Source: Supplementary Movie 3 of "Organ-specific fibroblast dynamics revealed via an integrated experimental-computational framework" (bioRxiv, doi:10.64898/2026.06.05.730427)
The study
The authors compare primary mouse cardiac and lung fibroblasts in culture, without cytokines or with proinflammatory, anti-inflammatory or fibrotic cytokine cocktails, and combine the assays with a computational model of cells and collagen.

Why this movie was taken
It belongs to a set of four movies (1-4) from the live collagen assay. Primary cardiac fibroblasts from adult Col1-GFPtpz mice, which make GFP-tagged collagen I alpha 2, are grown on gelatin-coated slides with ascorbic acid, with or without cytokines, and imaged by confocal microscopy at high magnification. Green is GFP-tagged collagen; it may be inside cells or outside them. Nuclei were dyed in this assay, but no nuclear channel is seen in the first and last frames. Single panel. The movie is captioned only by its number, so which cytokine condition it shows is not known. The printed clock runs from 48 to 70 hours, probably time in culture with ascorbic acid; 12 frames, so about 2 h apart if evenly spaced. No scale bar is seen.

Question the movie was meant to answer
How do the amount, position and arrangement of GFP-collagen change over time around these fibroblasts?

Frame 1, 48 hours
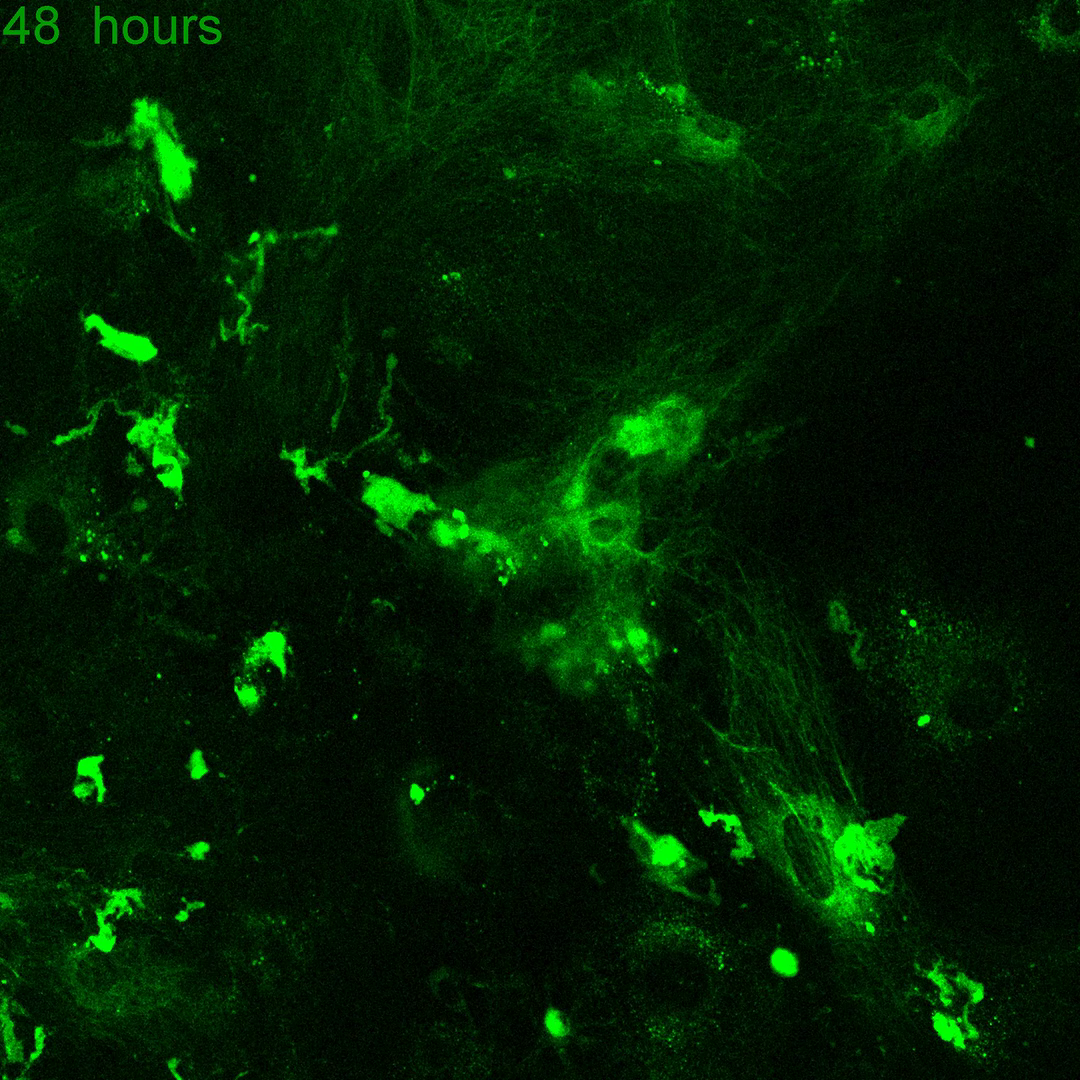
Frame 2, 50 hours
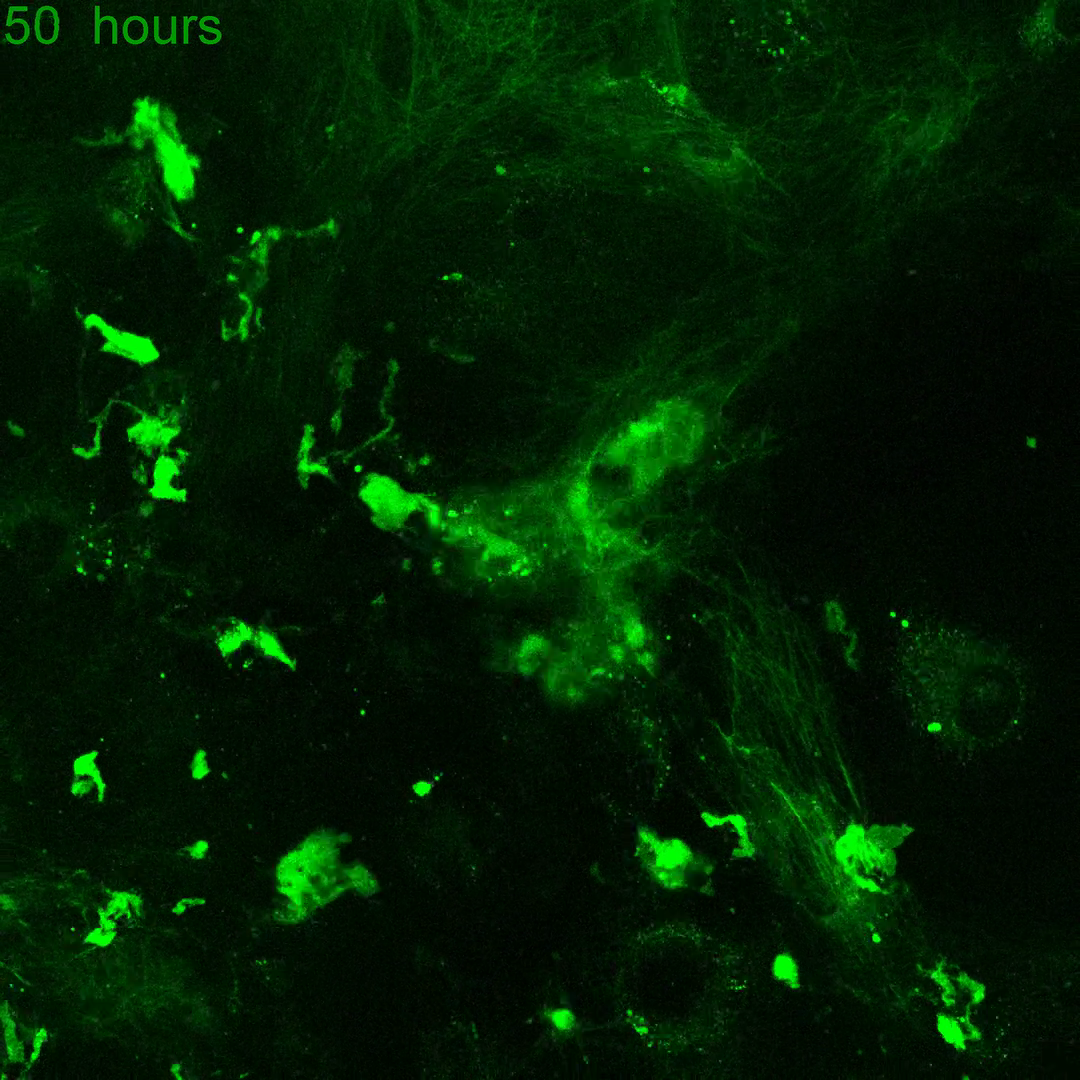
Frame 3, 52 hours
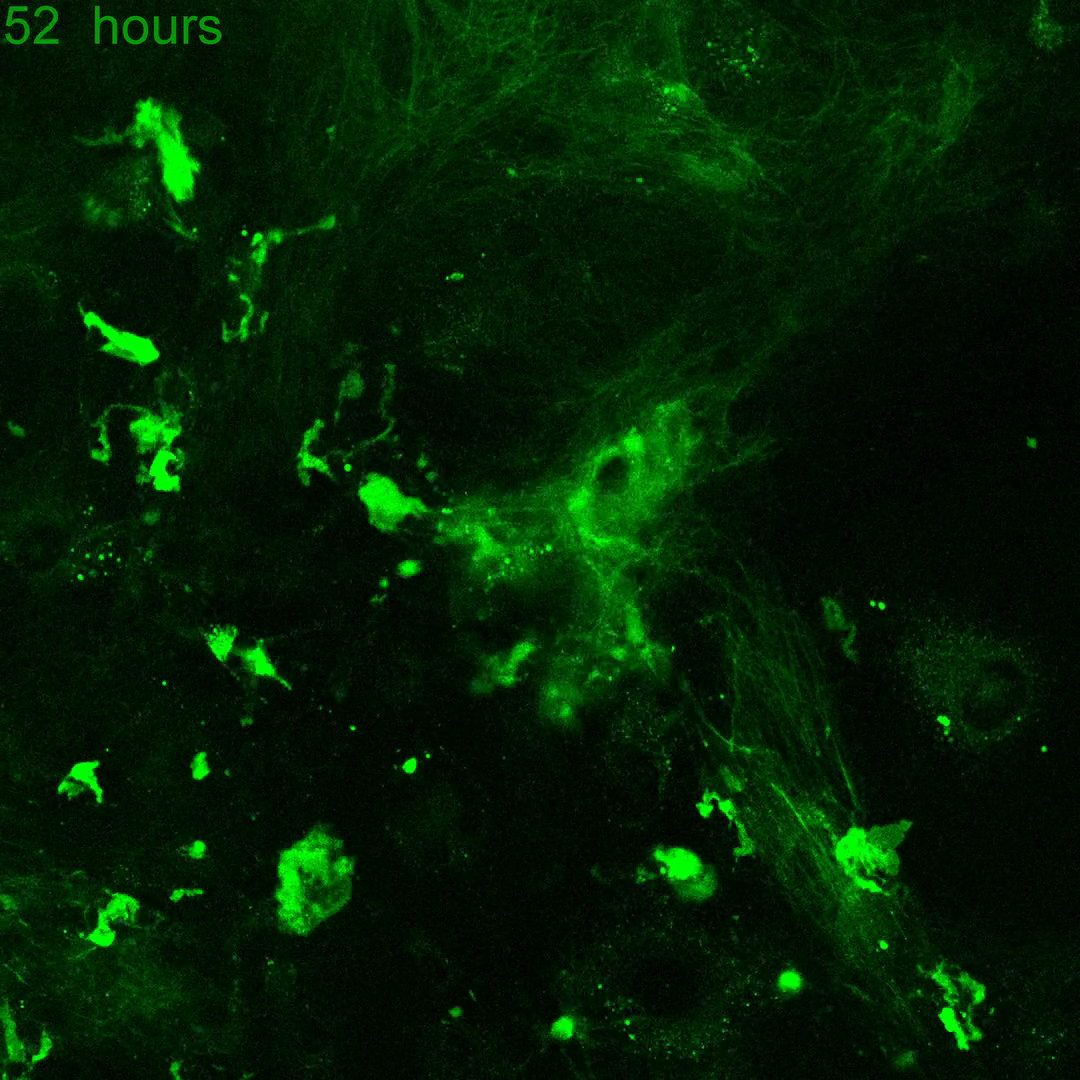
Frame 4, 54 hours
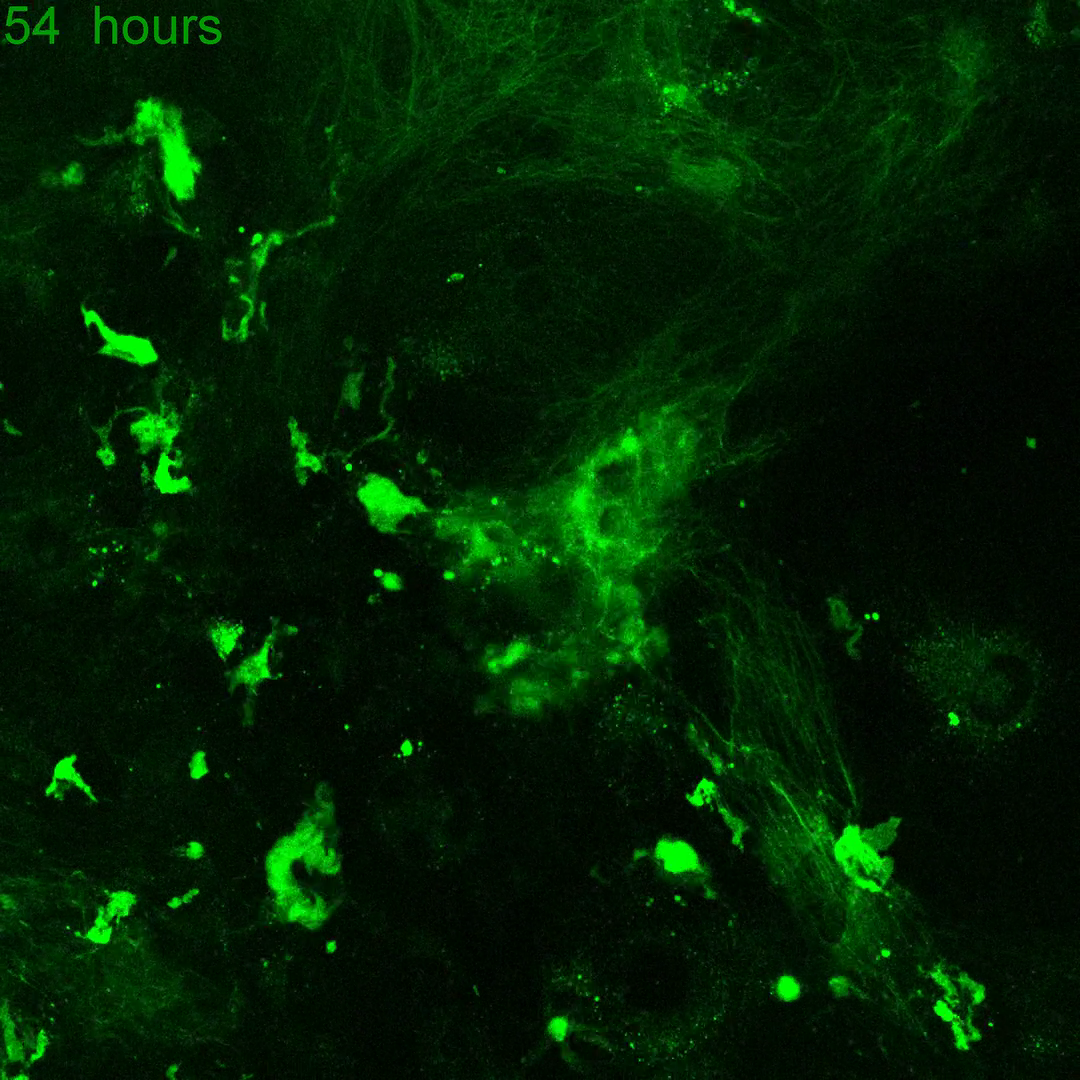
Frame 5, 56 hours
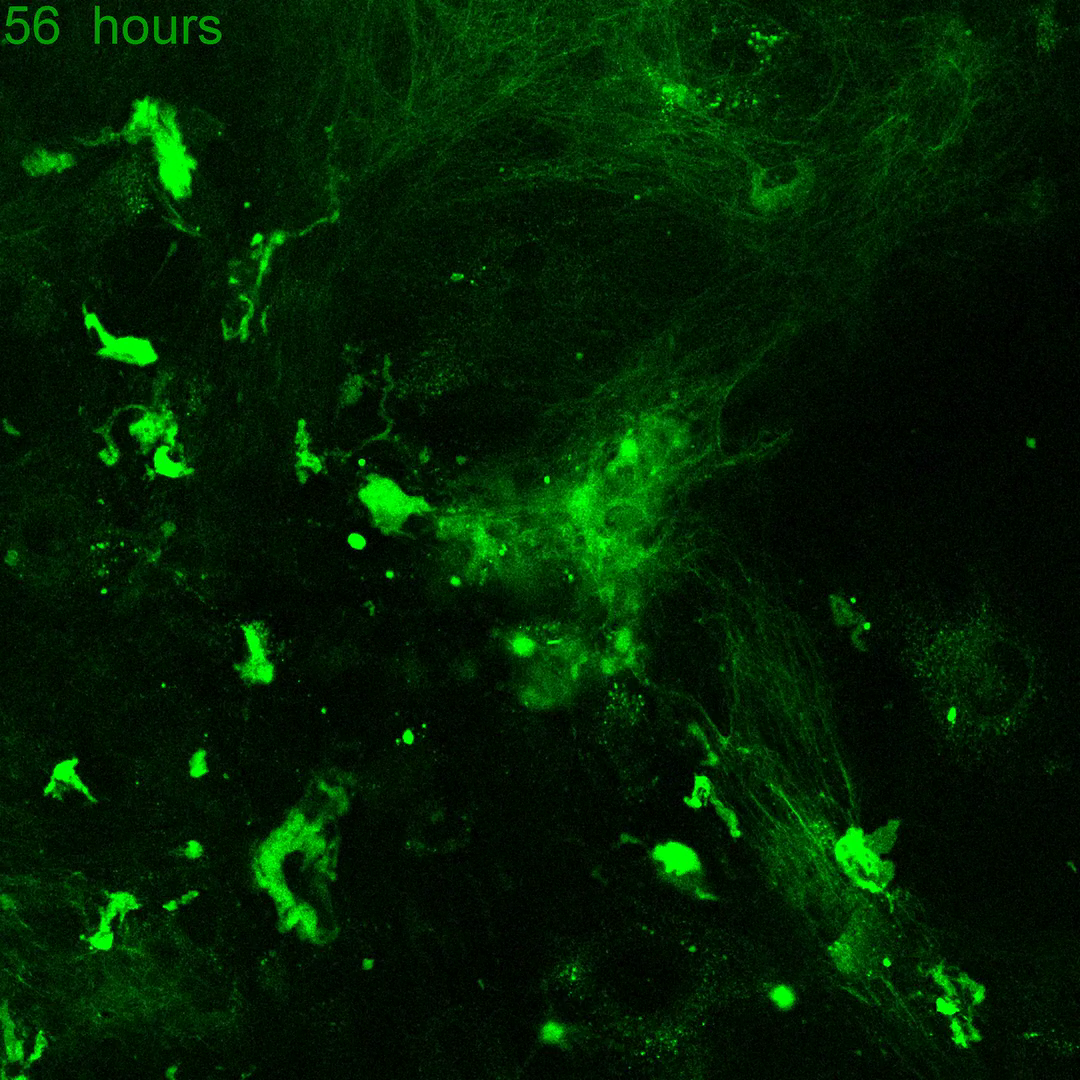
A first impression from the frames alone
A small dense collagen particle travels across apparently empty ground to the central cluster, then slows. The frames show a small, compact, often pointed body moving up toward the cluster in most intervals from 48 to about 64 hours. It then shifts sideways and stays beside the lower lobes. Nearby large clumps barely move, so stage drift does not explain it. The earlier notes do not describe this path. Its direction is more persistent than the back-and-forth motion of the left bodies. Inference: a GFP-poor cell may carry it on its surface or in a vacuole, or contracting cells may tow it through matrix that carries no GFP. If so, fibroblasts would be gathering old collagen toward a hub as well as depositing new collagen. A small motile cell or cell fragment remains possible, and identity is inferred across 2 h gaps.

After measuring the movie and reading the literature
Dim migrating cell seems to carry collagen clump
One speck of fluorescent collagen, probably a few micrometres across, crosses seemingly empty ground to the edge of a collagen-rich cell cluster over about 16 hours in step with a barely visible cell-sized haze, while other mobile specks show no shared drift toward the cluster.

What is seen is one body. A compact, saturated collagen speck with one or two satellites moves from well below the central cluster at 48 h to beside its lower lobes at 64 h, up the image in 8 of 8 intervals, then slides sideways and slows. Steps are 7-46 px per 2 h, against field drift of at most 1.3 px and still clumps at about 1 px. Net over path is 0.79 to 64 h (p=0.007 against random turning, but the body was chosen for looking directed; 2 of 11 steps move away).

The ground is not empty. A dim haze about the size of a cell's central region lies just below the body in frames 1-8, clearest in 1-4. A simple brightness test did not beat control tracks. A texture test did: with bright objects masked, haze matches better when moved with the body than when held still in 6 of 8 intervals. None of 400 offset regions and none of 1000 random-direction controls reached this gain, and frames 1-6 alone give p=0.005. Starting the window 30-40 px away with wider masks gives 6-7 of 8. Figure 5d agrees: dark regions hold stained nuclei with bright puncta beside them. With those nuclei as a rough ruler the body is about 3-5 um and moves about 3-4 um/h, of the order of the paper's nuclear travel. The simplest account, inferred, is a GFP-dim migrating cell carrying the aggregate inside or on its surface. No membrane or nuclear channel tests that, and haze was tested for this body only.

Gathering of old collagen to a hub is not supported. Of 10 other mobile bodies in this movie, 4 head strongly toward the cluster, 2 strongly away and 4 neither, too few to exclude a weak bias. Headings in other movies are mixed. One of three other movies has a rod that nears a cluster and slows, but its early jumps exceed 200 px and its identity is uncertain.

Area falls from 227 to 116 px by 62 h; two large still clumps lose less, but two other bodies shrink as much and the signal is saturated. Digestion is untested.

The paper uses these movies for collagen laid along existing fibres and does not describe moving aggregates in the passages and figures opened. Fibroblasts holding internalised collagen as dots, recycling it and cells moving GFP-collagen are published. What is left is one long-followed example of known behaviour.

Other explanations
Small GFP-positive cell, apoptotic fragment or debris, itself riding on the dim cell or crawling: about 13%. For: compact, saturated, changes shape, shrinks. Against: haze moves with it, so a carrier or parent cell is still needed; collagen identity of the body rests on GFP alone.
Towing through GFP-free matrix by the contracting cluster: about 4%. For: heading roughly to the cluster; towing could also move haze. Against: still clumps nearby move about 1 px and offset regions do not share the motion; sideways end.
Different particles linked across 2 h gaps: about 3%. For: one 46 px step. Against: satellites and smooth size change.
Drift or imaging artefact: under 1%.
Directed gathering to the cluster as an added purpose (overlaps carrying): under 10%; 1 path, no shared bias.

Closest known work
Nearest: PMC5703610 (opened by keyword): fibroblasts on labelled collagen take it up as intracellular dots, and blocking autophagic flux raises it. Same: fibroblasts pick up and hold collagen. Differs: added collagen, stills, no cargo followed through migration.
PMC11735028 (opened): tendon fibroblasts take collagen I into puncta and recycle it into fibrils, with live imaging of uptake. Same and different as above; adds re-use of collagen.
PMC6759523 (opened; same GFPtpz mouse): cells move and reshape GFP-collagen in bone cultures, 4.8 um/h early. Differs: tissue-level and fibril motion, no isolated carried clump in passages read.
PMC12012225 (opened): secretory carriers average 0.47 um, much smaller than this body.
PMC10461395 (opened review): collective transport of fascia matrix into wounds; tissue scale.
PMC12595305 (abstract opening only).
Left as new: one several-micrometre endogenous GFP-collagen body followed for about 16 h with a dim cell-like haze in cardiac fibroblast culture.

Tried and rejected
Hub attraction: no shared bias, 4 toward, 2 away, 4 neither of 10; brightness-gradient headings also mixed. Sector brightness as proof of a carrier: failed, 11% of controls as high. Texture match: 2 of 8 intervals against in the first setting, so controls were added. Offset controls include still ground, which makes them easy to beat; the random-direction control is the fairer one. Movie 2 rod as a clean repeat: jumps of 200-290 px, no visible carrier. Drift: rejected. A check printed nothing and was rerun as a check. Automatic links were not hand-checked.

